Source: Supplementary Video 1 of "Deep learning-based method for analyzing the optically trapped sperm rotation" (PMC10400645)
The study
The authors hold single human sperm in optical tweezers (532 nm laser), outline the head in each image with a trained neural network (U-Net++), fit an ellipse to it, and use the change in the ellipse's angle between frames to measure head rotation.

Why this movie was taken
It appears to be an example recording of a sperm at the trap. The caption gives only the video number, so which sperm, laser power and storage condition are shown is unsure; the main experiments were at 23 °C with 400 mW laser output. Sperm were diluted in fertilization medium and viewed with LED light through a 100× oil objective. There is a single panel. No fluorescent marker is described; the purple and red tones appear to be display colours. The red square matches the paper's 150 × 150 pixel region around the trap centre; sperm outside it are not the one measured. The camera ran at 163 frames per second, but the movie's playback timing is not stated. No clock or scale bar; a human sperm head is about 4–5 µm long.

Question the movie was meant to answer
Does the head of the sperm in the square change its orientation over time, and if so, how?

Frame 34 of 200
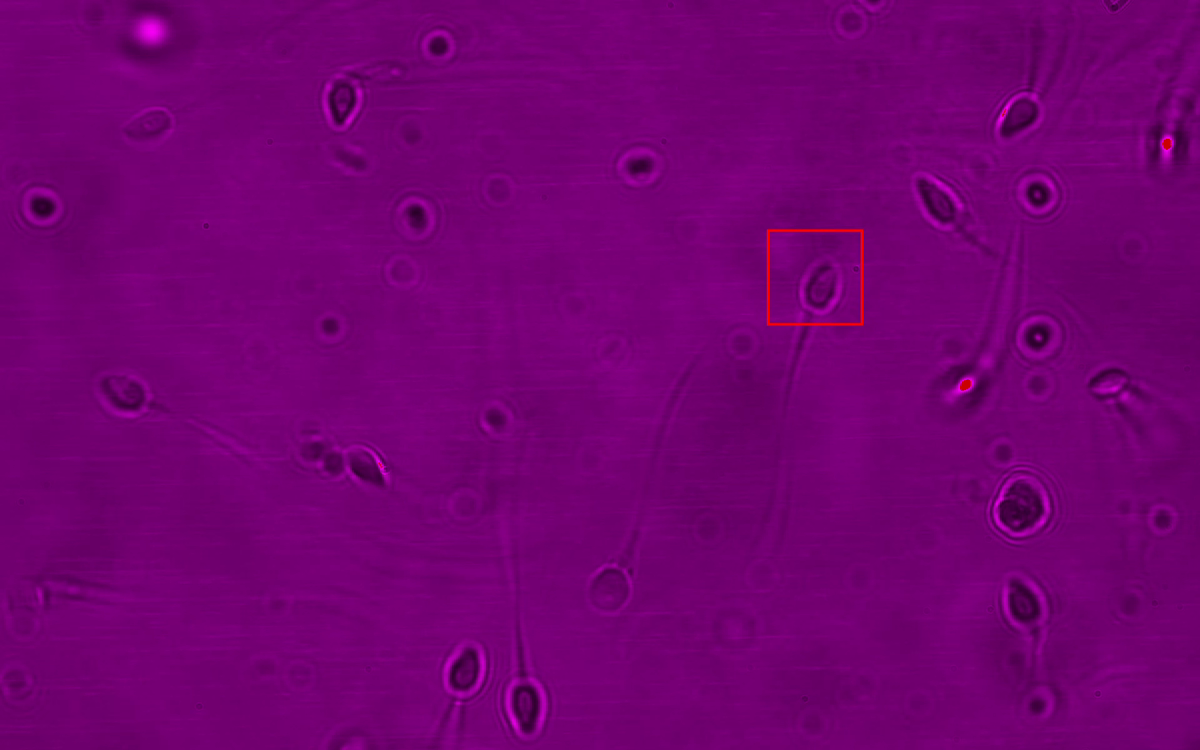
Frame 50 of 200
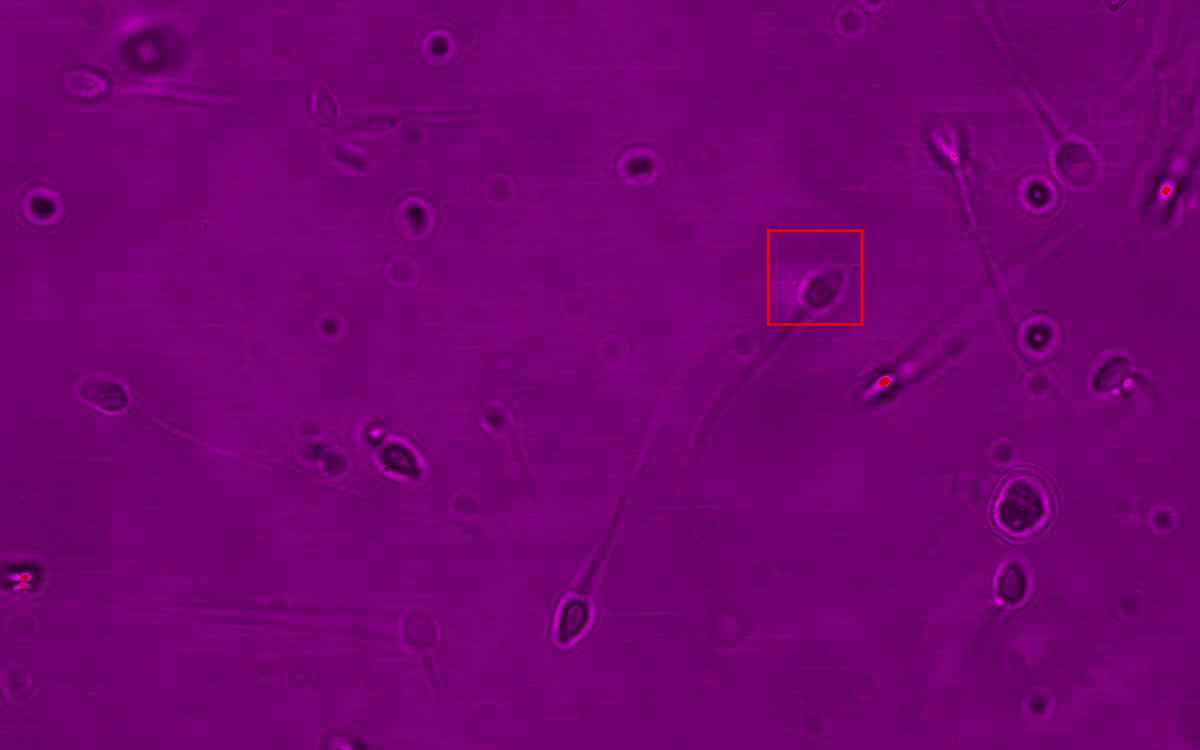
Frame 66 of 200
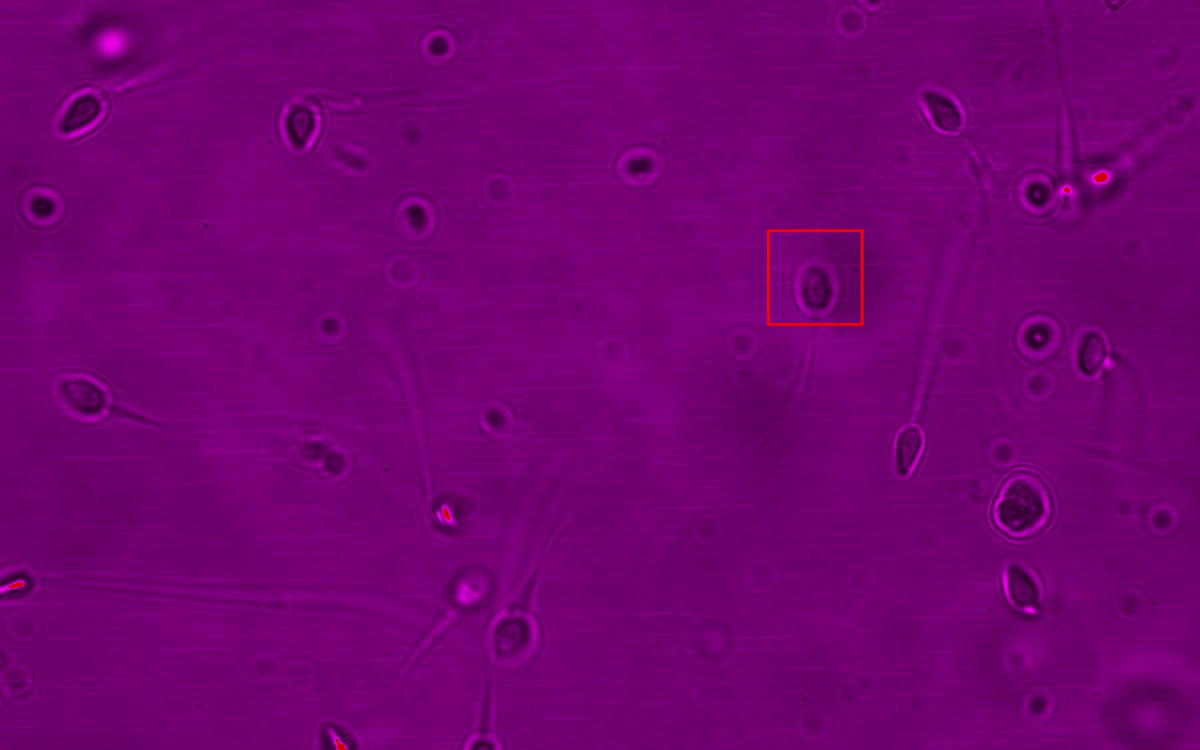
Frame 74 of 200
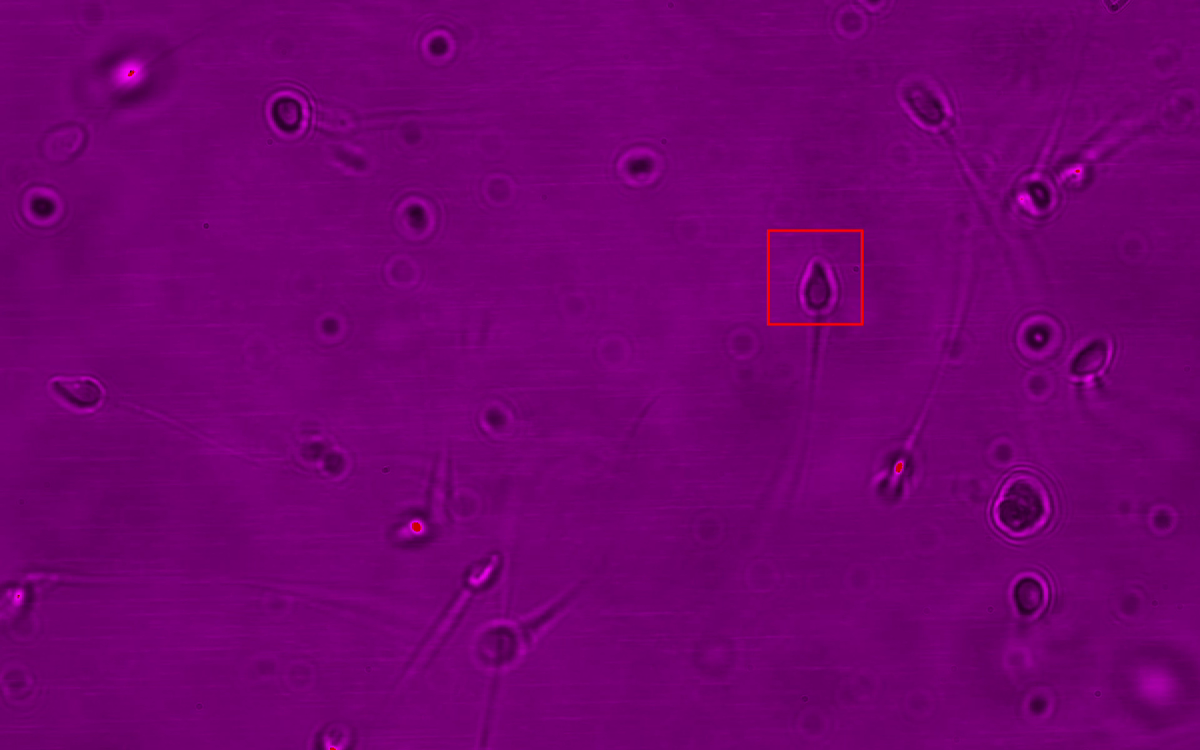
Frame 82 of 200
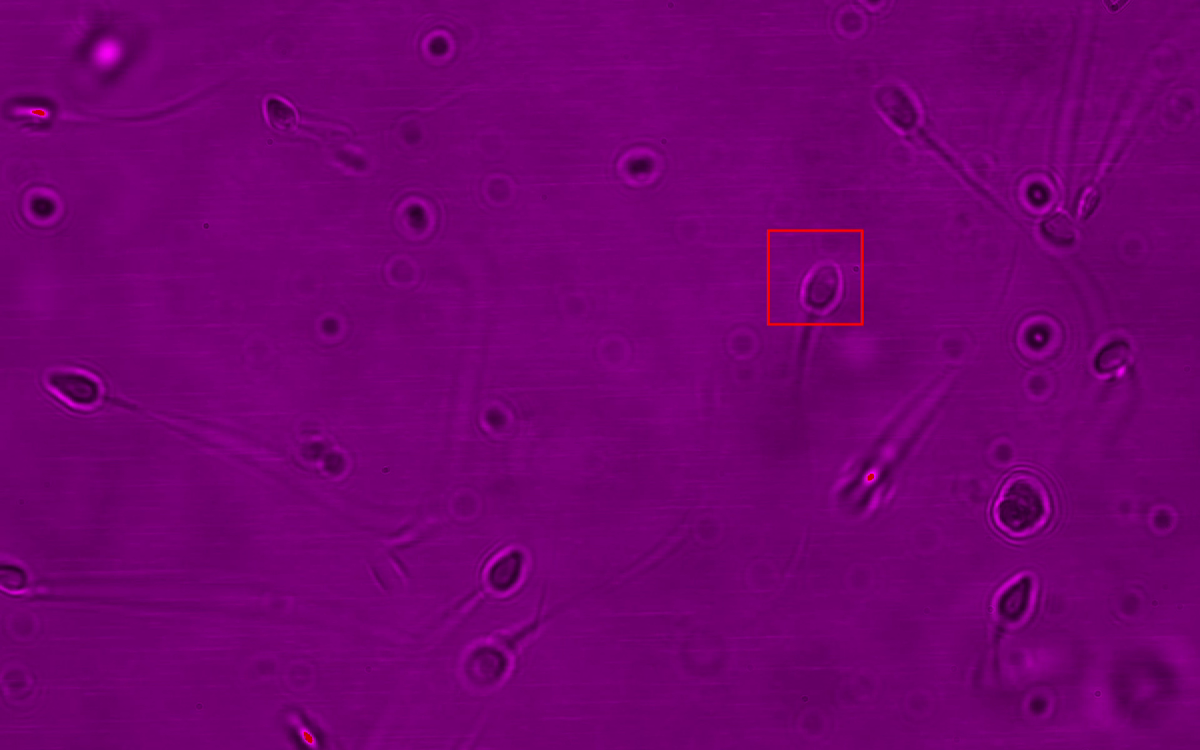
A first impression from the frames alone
The largest tilt and largest return of the trapped head coincide with another sperm's tail lying along its own. Seen: a neighbour swims away from beneath the trap with its tail trailing back toward the boxed cell. At 50-57 and 63 the trapped tail and this neighbour's tail form what looks like one almost continuous line between the two heads. The boxed head then shows its greatest clockwise lean (about 45°, still about 35-40° at 63). At 66, with that line no longer evident, it jumps back by about 40° to vertical. The notes credited this swing to the trapped cell's own flagellum and did not mention the overlap. Inference: contact, entanglement or close flow coupling between antiparallel tails could drag the trapped flagellum and enlarge the swing. The tails may only cross at different depths, and one event cannot separate cause from coincidence.

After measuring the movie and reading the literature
Trapped sperm's big swing beside a neighbour's tail
In one event, a laser-held human sperm made its widest head swing while another sperm's tail lay beside and across its own in two of 26 images, but a second sperm's close pass had no such effect and the movie cannot show whether one cell pulled the other.

What is missing comes first. To show that one sperm's tail swung another's head needs depth, full-rate images and swings compared with and without a neighbour. None can be had from these files; there is one event in one cell.

The coincidence itself is seen. The movie has only 26 distinct images, so the event is five. The authors' angles for main images 6-11 are 16, 40, 46, 38, -2 and 3 degrees (matching). Forty-six is the largest lean of 26 and the 40-degree return the largest step. The neighbour's tail lies about 2.4 um beside the trapped tail in image 8 and merges with it in image 9, then the two part: 2 of 26 images.

Cause is untested, and the evidence is mixed. A trapped sperm keeps beating, and its head follows the angle at which its own tail leaves it (r = 0.89 over 25 images). The one image with merged tails lies 2 degrees from the line fitted without the event. A second sperm later left in the same antiparallel manner, its tail about as near in projection, with leans of 0-21 degrees in 4 of 4 images. Seven images with a close foreign tail average 21 degrees against 20 in the rest. Leans peak every four to six images, during and after the event.

Against the ordinary reading, images 7, 8 and 10 leave the own-neck line by +17, +10 and -14 degrees (4.2, 2.6 and 3.5 SD). Two of the three widest leans fall in the overlap, and the peak exceeds the other four (29-34). The excess is greatest in image 7, before the side-by-side or merged images, where the authors' mask is notched, and almost nil in the merged image. That pattern fits a biased outline better than a pulled tail, but this is inference.

Two confounders remain. The neighbour moves about 21 um in nine steps, impossibly fast at 163 fps, so images are probably tens of milliseconds apart. At a beat near 20 Hz roughly a beat may be missed, and the 'jump' need not be abrupt. Also, a large out-of-focus body crosses the trap's projected position, nearest in image 9.

The other three movies are the crop, mask and ellipse of this recording, so there is no independent repeat. The paper shows this 46-degree image in Fig 2c and frequent 30-40 degree swings of S2 in Fig 3c, and does not mention the neighbour. Verdict: most likely an ordinary swing, already shown in the paper, with an untested coincidence.

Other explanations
1. Neighbour A's tail enlarged the swing by contact, entanglement or flow: about 12%. For: coincidence in images 8-9, return when the tail leaves, head beyond its neck line in image 8. Against: the largest excess is in image 7, before the side-by-side or merged images, and it is almost nil in the merged image 9; a pull on the tail should reach the head through the neck; the second pass had no such effect (0 of 4 images above 21 deg); tail contrast differs in image 8, hinting at different depths but uncalibrated.
2. Ellipse or mask bias in images 7-10, perhaps helped by the passing disc, on top of an ordinary swing: about 15%. For: mask notch in image 7; residuals +16.6 and -13.7 deg in images 7 and 10. Against: the lean in image 8 is plain in Video 2 and its neck leans 36 deg.
3. A different body physically disturbed the cell: about 8%. Shown: a defocused disc about 12 um across passes over the projected trap; its centre, placed by eye, is 5, 4, 2, 3 um away in images 7-10, nearest in image 9. Against: it is strongly out of focus, so probably well away in depth.

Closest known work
Nearest: PMC10400645 (source, opened): same cell, same swing, plotted; no neighbour effect. Left as new: only the unreported coincidence of one swing with one tail overlap, cause untested.
PMC9790903 (opened, passages): trapped human sperm roll at about 4-8 Hz; no neighbour effect in passages seen.
PMC5680276 (opened, passages): head-tethered human sperm beat at about 20 Hz; single cells; used for timing.
PMC5908526 (opened, passages): simulated neighbouring sperm interact by flow and steric contact, so coupling is plausible; free suspensions, no trapped cell.
PMC3926395 (opened, passages): rotation of trapped human sperm; nothing on neighbours in passages seen.
PMC4113993 (abstract only): two held Volvox cells synchronise by flow; different organism, controlled distance.

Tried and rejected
Two automatic head segmentations failed (no useful correlation with plainly visible angles) and were not used. A first neck measurement with a median background was biased (image 8 read 25.6 deg; event residuals +17, +24, +10, -12) and was replaced. My first regression left the doubtful image 7 in the fit and so understated the event residuals; refitting without images 7-10 went against my reading and is reported. Matching Video 2 by simple resizing failed, redone with scale fitting. Brightness profiles as a depth test were only suggestive. The sinusoid did not reliably predict the first nine images (p = 0.10). The list of close-tail images was judged by eye, not blinded.

